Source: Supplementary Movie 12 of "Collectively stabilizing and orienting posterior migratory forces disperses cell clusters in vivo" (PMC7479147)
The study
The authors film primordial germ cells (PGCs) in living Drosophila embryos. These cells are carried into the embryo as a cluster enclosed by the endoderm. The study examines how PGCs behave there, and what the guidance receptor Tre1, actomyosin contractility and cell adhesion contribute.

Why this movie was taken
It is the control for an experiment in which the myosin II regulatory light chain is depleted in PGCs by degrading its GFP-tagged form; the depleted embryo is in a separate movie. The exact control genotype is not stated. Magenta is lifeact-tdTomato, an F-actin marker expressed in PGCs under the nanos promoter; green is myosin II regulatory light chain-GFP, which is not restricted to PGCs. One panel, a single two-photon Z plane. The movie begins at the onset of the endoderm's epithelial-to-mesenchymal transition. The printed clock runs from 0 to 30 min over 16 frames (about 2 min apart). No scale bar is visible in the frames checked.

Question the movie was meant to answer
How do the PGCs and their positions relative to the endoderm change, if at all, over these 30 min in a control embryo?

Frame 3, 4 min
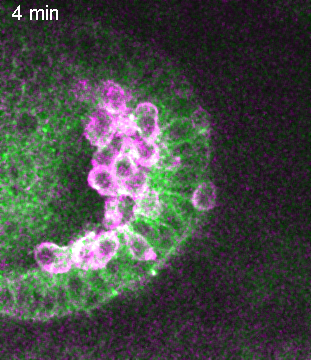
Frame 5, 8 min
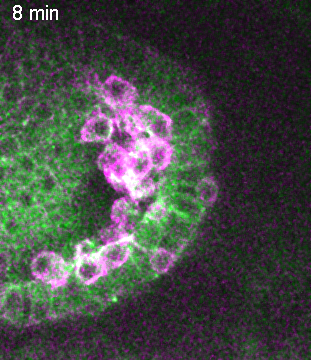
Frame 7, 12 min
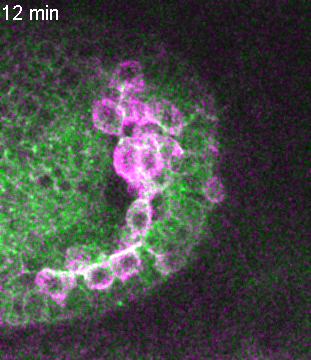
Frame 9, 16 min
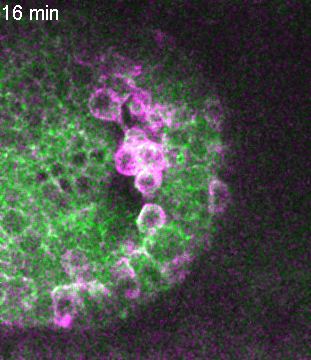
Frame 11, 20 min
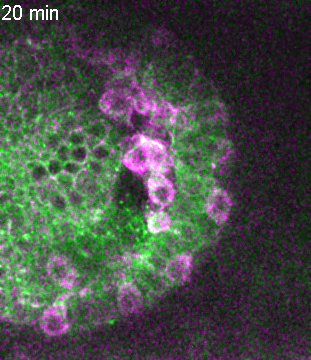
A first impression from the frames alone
A shared actomyosin band links several PGCs and breaks up as they leave individually. Seen: from about 6 to 12 min the luminal edges of at least three flank PGCs merge into a smooth, increasingly straight band rich in lifeact and myosin. By 14 min it has split into a curved cap on one PGC and a straight remnant. By 16-18 min the cells on either side have shifted outward and little of the band remains. Inference: the rears of individual PGCs may be mechanically coupled for a few minutes, through PGC-PGC adhesion or attachment to the endoderm's apical belt. The straightening suggests tension, and rupture could set the time of release. Coupled rears would be a different intermediate from each PGC pulling alone. Against this, the band could be the endoderm's apical myosin overlaid on PGC lifeact, and its loss could simply accompany the endoderm's transition.

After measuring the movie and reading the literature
Germ cells' aligned rear edges resemble one cable
In one fly embryo, the myosin-rich rear edges of about three germ cells lined up for a few minutes into what looks like one band as they sank into the gut wall, but the movie cannot show that the band pulls as a unit or sets when the cells leave.

What this movie cannot test should come first: who owns the band's membrane, whether it carries tension, and whether its loss releases cells. There is one band, over about three PGCs, in one control embryo.

When the endoderm begins its transition, the lower-flank PGCs already have a myosin-rich side towards the lumen. Over the next 12 min this zone sharpens, its half-width falling from 13.5 to 8 px. At 10-12 min the luminal edges read as one line of lifeact and myosin; at 12 min 95% of the 108 px trace exceeds 200 in green. At 14 min it is interrupted, leaving a straight remnant and a separate cap on one cell; by 18 min it is nearly gone while PGCs lie deeper. The band and its loss are real.

Parts of the first description fail. Myosin lines the rim from 0 min, and at 8 min the left PGC is not joined. The whole band does not straighten: chord over length is 0.978 at 6 min and 0.946-0.952 at 10-12 min, when two arms meet at a bend of about 30-38 degrees. The main visual argument for a taut cable is lost, although the remnant is straight.

The likeliest account is that neighbouring PGCs, each with myosin at its rear, are lined up against the endoderm so that their rears form a line. Lifeact and myosin peaks coincide, and rear myosin contrast (2.5-3.1) exceeds the same cells' outer edges (1.7-1.9). In the myosin-depleted embryo a row of four PGCs has rear contrast of about 1.5, so a row can form without a strong band, though the dim endoderm there weakens the comparison. Against a purely PGC origin, myosin stays high where lifeact dips at 12 min, and the band is brighter than a lone PGC's best side (235 against 199-217). Some endoderm cortex probably contributes.

The paper reports the underlying biology: stable inward-facing rear myosin, contraction to foci that tether PGCs, then retraction or snapping. Fig. 5a, this experiment, skips 10-12 min, and the text read names no multi-cell band. None of five other movies opened repeats it. Rear supracellular cables are known in neural crest. I regard this as a geometrical variant of reported behaviour, seen once. PGC-only myosin with an endoderm junction marker in fast volumes, and laser cuts before 12 min, would settle it.

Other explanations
1. Mechanically coupled PGC rears under shared tension, rupture timing release (about 10%; one event). For: continuous myosin over about three cells, a straight remnant, and a break at the time cells move apart. Against: the whole band bends more at 10-12 than at 6 min; it has a gap at 8 min; the remnant shows no evident shortening (left arm about 41 px at 12 min, remnant about 40 px at 14 min; material identity not established). Recoil takes seconds and would be missed at 2 min.
2. Endoderm apical or junctional myosin overlaid on PGC lifeact (about 22%). For: GFP not PGC-restricted, myosin persists in lifeact gaps, spokes meet the band, loss coincides with endoderm EMT. Against: bare endoderm luminal signal is weaker, lifeact is strong along most of the line, and the line lies luminal to PGCs sinking into the endoderm.
3. Optical overlap or saturation merging separate rears (about 3% as sole cause; contributes to the smooth look). For: clipped pixels. Against: the less clipped 14 min remnant (7-16% above 250) is still a sharp line extending beyond one cell.

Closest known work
NEAREST: PMC7479147 (source; opened). Same: inward-facing myosin/F-actin-rich PGC rears, tethers between PGCs that release or snap. Differs: rosette and point-like foci, not a line over a row. Left as new: only that linear arrangement over about three cells, seen once.
PMC12822358 (opened by keyword). Rear/peripheral supracellular actomyosin cable driving neural crest cluster chemotaxis. Same: actomyosin continuous across cell rears. Differs: cohesive migrating cluster; here cells disperse and coupling is untested.
PMC13273321 (opened by keyword). Drosophila PGCs leave the midgut individually with E-cadherin at germ cell-epithelial contacts. Same: exit setting. Differs: no myosin band in the passages read.
PMC12448320, PMC10112930 (not opened; abstracts). Supracellular actomyosin in epithelia, general precedent.

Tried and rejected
First shortest-path trace gave chord/length 0.918, 0.845, 0.785, 0.818 at 6-12 min, also not rising; dropped because its ends wandered along cell outlines, and replaced by a ridge refined within 5 px of a hand-placed line. Whole-band straightening: tested, not found. Red-green offset as a test of ownership: too small, too clipped and inconsistent in sign. Recoil at 12-14 min: not resolvable. Movie 13 as a clean origin test: rejected, since its endoderm is dim and the display is scaled to a bright inclusion. Second band elsewhere in the main movie: arcs and caps seen, none of this length (0 found by eye).

